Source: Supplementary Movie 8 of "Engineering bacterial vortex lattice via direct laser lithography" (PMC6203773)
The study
The authors place a dense suspension of swimming Bacillus subtilis (strain 1085, about 10^10 cells per cm3) in a thin hanging droplet pierced by 3D-printed vertical micropillars, and film how the pillars affect the bacteria's collective motion.

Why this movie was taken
It is part I of an experiment varying array size at fixed pillar spacing. Transmitted-light view, ×10 objective, inverted microscope; no fluorescent marker and no overlay. Bright dots are the pillars (14 µm wide, 150 µm tall in the methods), in separate square arrays with a spacing of 70 µm, which can serve as the scale. Arrays of 3×3 (two), 4×4, 5×5, 7×7 and 8×8 pillars are visible, plus one six rows high cut by the left edge. The grey areas between and around arrays are bacterial suspension; the areas outside arrays are pillar-free. Played at real speed; recordings in the paper were 30.0–52.7 frames per second, the exact rate here is not given. No clock or scale bar.

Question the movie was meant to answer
How do the bacteria move between the pillars, and does this depend on the size of the array?

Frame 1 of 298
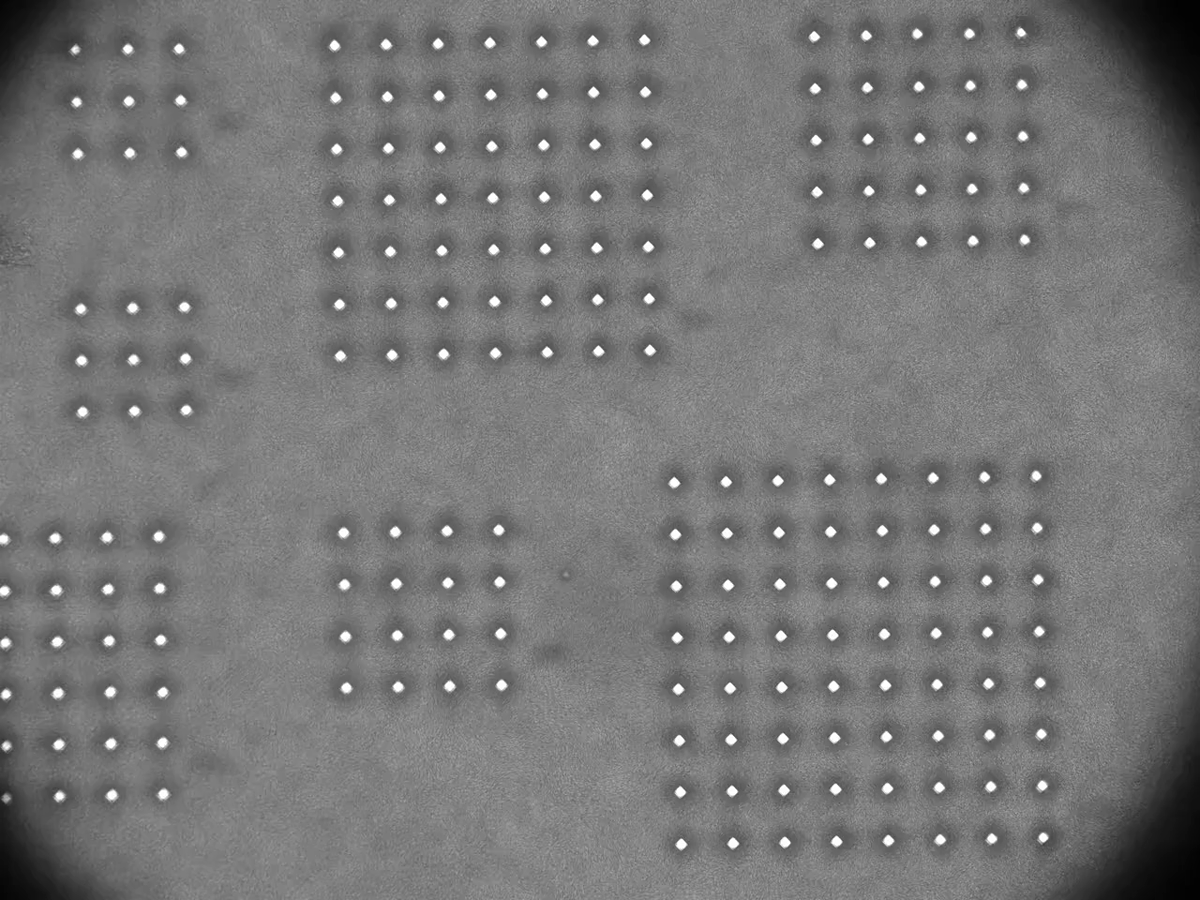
The system is a crowd of swimming Bacillus subtilis, each a rod a few micrometres long, driven by a bundle of rotating flagella behind the cell body. Each swimmer pushes fluid out along its axis and draws it in from the sides. At about 10^10 cells per cm3, collisions and shared flows align neighbours, and in other dense suspensions this produces "bacterial turbulence": jets and vortices tens of micrometres wide that keep forming and breaking up. Swimming is costly, and the thin droplet probably helps supply oxygen.

The pillars are passive obstacles about 14 µm wide, spaced 70 µm apart, so each four-pillar cell could hold roughly one vortex. Coupled cavities are known to order neighbouring vortices into alternating rotation. The experiment asks whether sparse pillars can also organise the flow, and whether that needs many neighbours: a 3×3 array encloses only four cells, an 8×8 array 49, and the open suspension serves as an internal control.

The suspension already fills the spaces between and around the arrays. In the close-up its fine grain forms short streaks whose direction varies from patch to patch, consistent with locally aligned swimmers, although individual cells are barely resolved. A single frame cannot show speed, rotation or order. The dark halos around pillars may be optical or meniscus effects, so they are not evidence of cell accumulation.

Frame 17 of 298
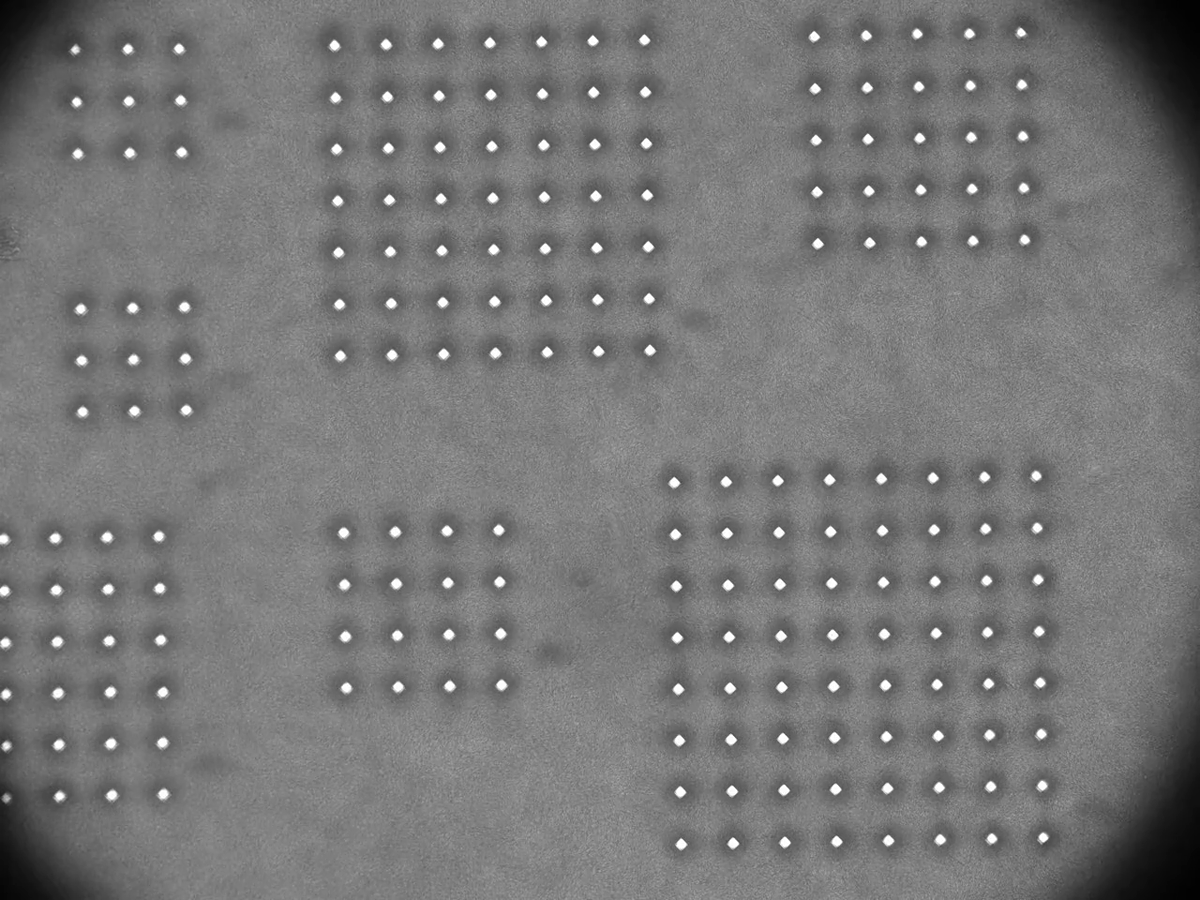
The bacteria already circle between the pillars, and in some arrays neighbouring whirls turn in opposite senses. Their fine grain moves coherently from frame to frame, so each four-pillar compartment has a readable net rotation over this 0.3–0.5 s. In the 4×4 array every compartment turns opposite to its neighbours; in the 7×7 about four fifths of neighbouring pairs are opposed, in the 8×8 about two thirds, and in the 5×5 and 3×3 arrays about half, which is chance. Opposed neighbours fit like gears: along the gap between two pillars both whirls push the shared stream the same way, so swimmers crossing there probably couple them.

In the pillar-free region above the 8×8 array, faint patches tens of micrometres wide change shape while the pillars stay fixed, as passing differences in density or alignment alter how the crowd scatters light. Imaginary compartments laid over open fluid show no such alternation, so it belongs to the arrays. The halos stay essentially unchanged, favouring a fixed optical or meniscus origin over shifting cell accumulation.

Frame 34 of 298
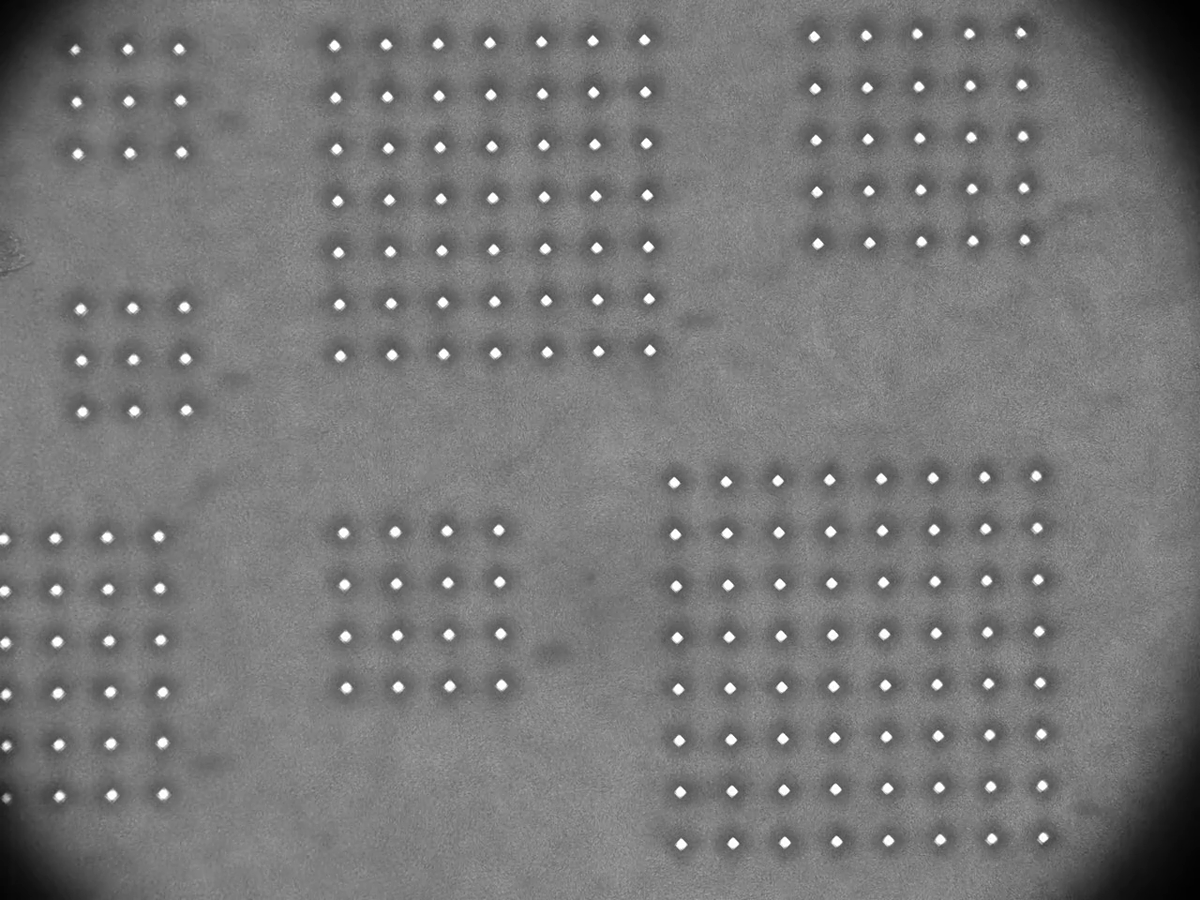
The open suspension keeps breaking up one pattern of collective motion and forming another, while the pillars hold theirs. Between the 5×5 and 8×8 arrays, the diffuse dark patch above the 8×8 array fades over about 0.3–0.6 s, while faint curved bands, roughly 100 µm long, become clearer nearer the 5×5 array. In other dense suspensions of pusher swimmers, aligned cells are unstable because the flows they generate amplify any bend, which feeds jets and vortices; that is probably the process here, though uneven density could also contribute.

In the 4×4 array all compartments keep the same alternating rotation as before, and the 7×7 keeps most of its own, with only about five of 36 compartments reversing. Pillars therefore probably steady a vortex by pinning the stagnant corners between streams. The upper 3×3 array behaves differently: its four compartments all turn the same way, so a small array need not alternate at all. Several dark smudges beside the arrays stay put, so they are fixed features rather than flowing bacteria.

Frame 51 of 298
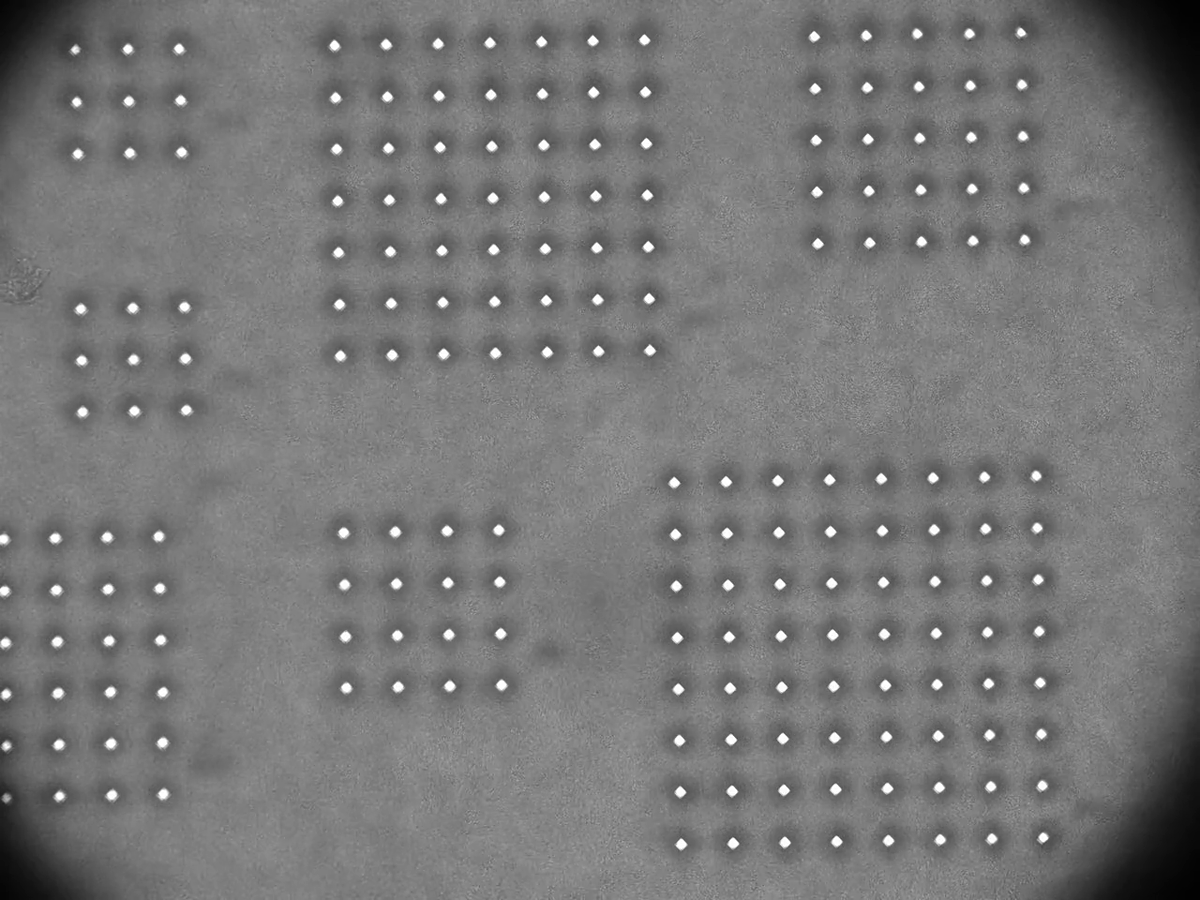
The swimmers lose their alternating order in one array while strengthening it in another. In the 4×4 array five of nine compartments reverse, leaving neighbours opposed in little more than half of pairs, close to chance; in the 7×7 array about nine in ten pairs are now opposed. Order so close by can break or build independently, as expected if each array is coupled mainly through its own gaps.

Near the lower 3×3 array, a granular clump, probably stuck cells or debris acting as a passive tracer, moves about 45 µm toward that array. At 30–52.7 frames per second that is roughly 80–140 µm/s. The open bacterial flow runs at about 50–85 µm/s, so a strong collective stream could carry it, although the clump may also lie at another depth.

In the pillar-free region beyond the corner of the 8×8 array, a dark streak about 60 µm long sharpens almost in place and disappears within about half a second, fitting a brief band of aligned or crowded bacteria. The smudges recur in a similar position beside most arrays, so they are probably printed marks rather than stuck material.

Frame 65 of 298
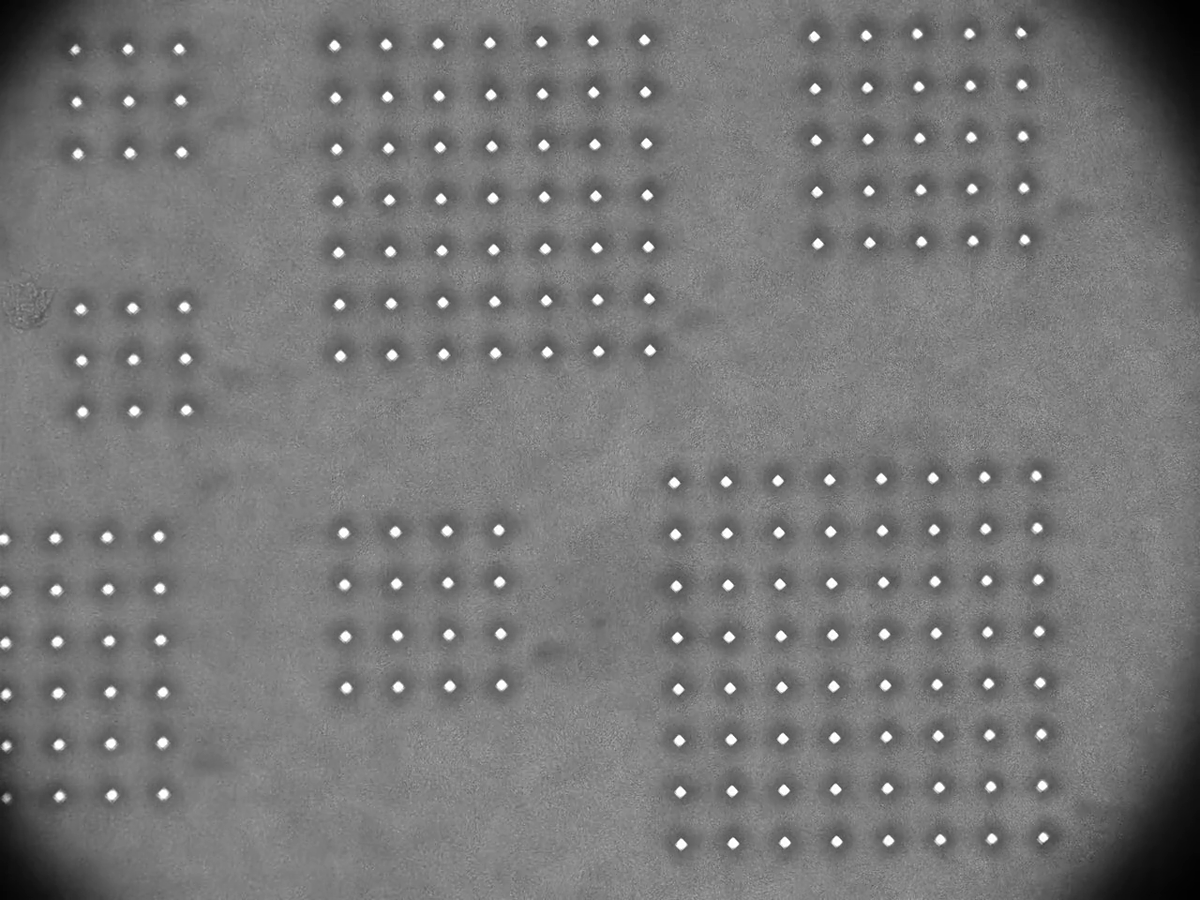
Two pieces of debris now travel almost in parallel, but the bacterial layer as a whole does not travel with them. The granular clump beside the lower 3×3 array moves a further 35 µm or so, and a small dark speck between the 4×4 and 8×8 arrays travels about 25–30 µm on a similar heading and becomes more distinct; both run at roughly 60–130 µm/s at the paper's frame rates. Averaged over the open suspension, the bacteria move that way at only about 10–15 µm/s, although the swimmers close to the speck stream along with it much faster. Local collective streams therefore probably carry most of the motion, with a weak shared drift added. The tracers are almost 900 µm apart, whereas the bacterial flow loses its common direction beyond about 100 µm, so their parallel paths are probably partly chance; differences in depth remain possible.

Inside the arrays, the 7×7 holds its alternation in more than four fifths of pairs and the 8×8 in about three quarters, while the 4×4 stays disordered at about three fifths.

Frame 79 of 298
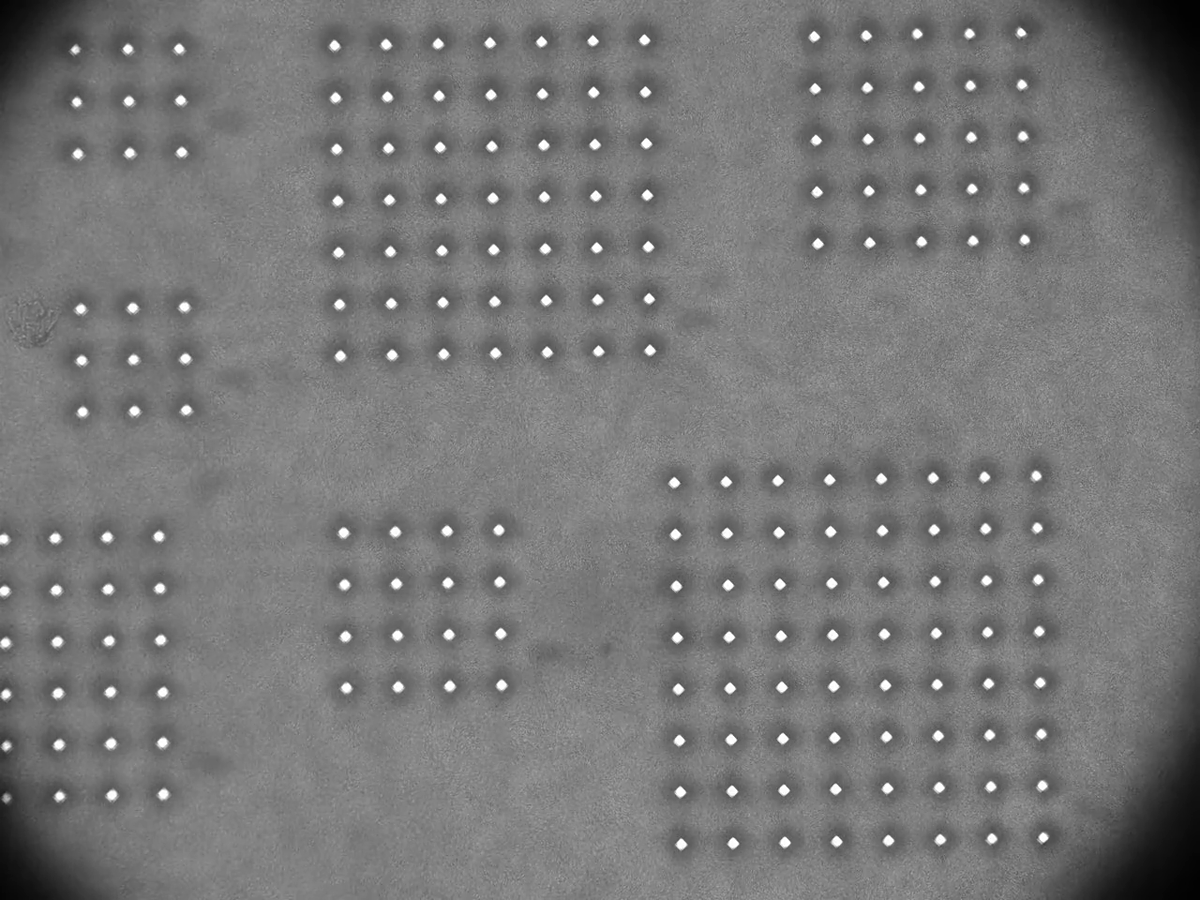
Local bacterial streams, more than a shared drift, appear to set the pace of each tracer. The granular clump beside the lower 3×3 array advances only about 23 µm, less than before, while the speck between the 4×4 and 8×8 arrays moves about 34 µm, faster than before; at the paper's frame rates these are roughly 50–85 and 75–130 µm/s. The fine grain around the speck streams the same way, but the open suspension as a whole averages only a fraction of that speed. A patch of collectively swimming bacteria could therefore speed up one tracer while another slows, though depth or drag from nearby pillars could contribute. The speck also darkens, probably as it changes depth toward focus.

A diffuse dark zone around the speck persists while finer mottling changes, so it probably reflects thicker or denser suspension rather than one short-lived aligned band. Between pillars, about four fifths of 7×7 neighbours and two thirds of 8×8 neighbours counter-rotate, both slightly fewer than just before, while the 5×5 array stays near chance.

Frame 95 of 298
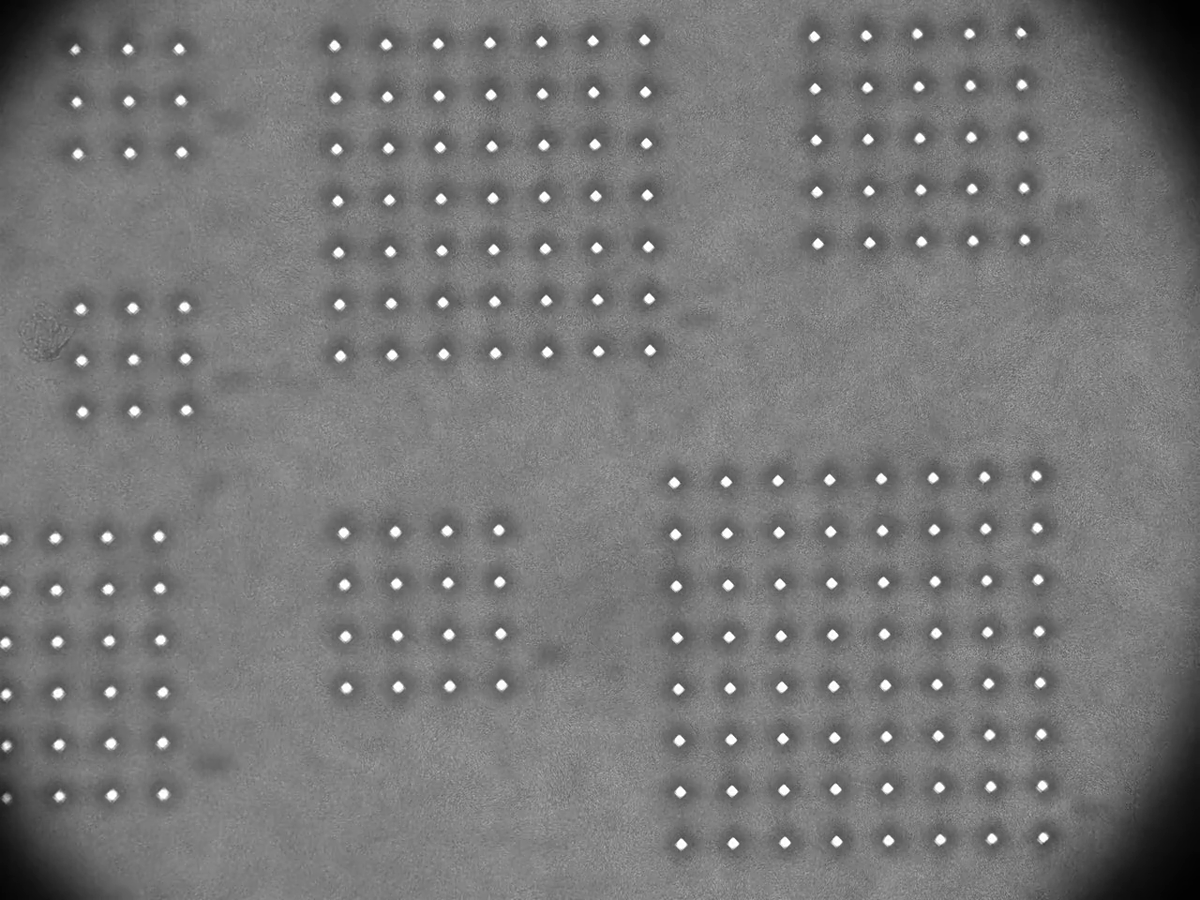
The bacteria in the lower 3×3 array now settle into full alternation, each of the four compartments turning opposite to its two neighbours. This shows that an array with only four compartments can order, at least briefly. The 7×7 array keeps nearly four fifths of its pairs opposed, the 8×8 somewhat over three fifths, so a larger array is not simply a more ordered one.

In the open suspension between the 5×5 and 8×8 arrays, a diffuse dark patch beside the 8×8 array's outer row weakens and fainter mottling develops nearer the 5×5 array, within about 0.3–0.5 s, consistent with short-lived alignment or crowding of swimmers.

The granular clump advances about 26 µm (roughly 50–85 µm/s) and its edge nears the outermost pillars of the lower 3×3 array; it is at least as wide as the gap between two pillars. The speck near the 4×4 array moves about 32 µm, turning slightly toward the 8×8 array as it fades, which suggests a change of depth out of focus.

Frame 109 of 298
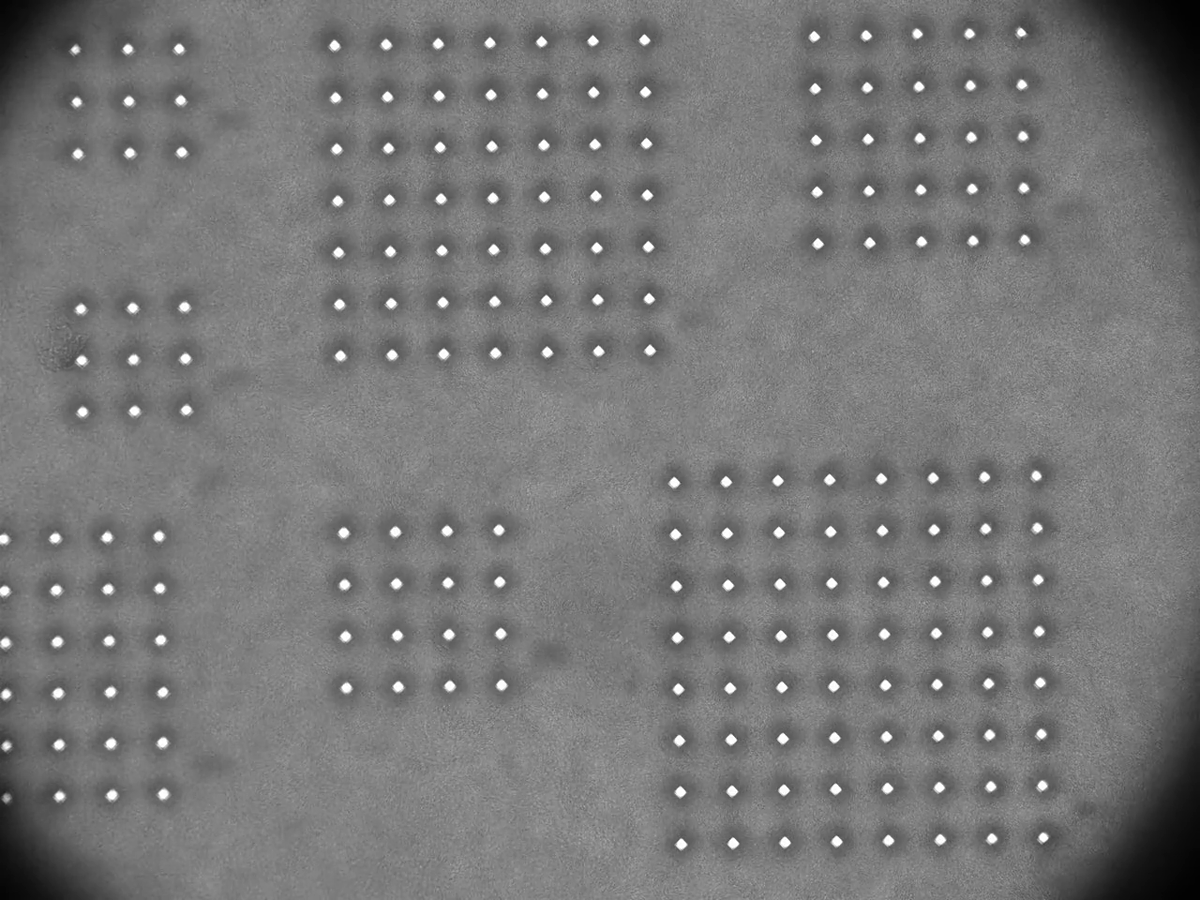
The bacteria in the upper 3×3 array fall into full alternation, while the lower 3×3 array loses its own as three of its four compartments reverse. Two arrays of equal size thus order and disorder separately, which suggests that four compartments are too few to hold a pattern against the surrounding turbulence. The 7×7 array has about 80–90% of its neighbours opposed.

Flow also brings the granular clump up against the lower 3×3 array, the first visible encounter between moving material and pillars. The clump advances roughly 20–25 µm, about 45–95 µm/s at the paper's frame rates, with little slowing even as its leading side overlaps the halo of a middle-row edge pillar and loses contrast there. Its path has turned toward the array; it may be sliding past at a different depth or only beginning to touch. The speck beyond the 4×4 array moves about 29 µm and also turns inward, toward the 8×8 array's outer column, with the bacteria around it streaming partly the same way. The broad dark zone near the speck persists, again favouring uneven thickness or density over a short-lived aligned patch.

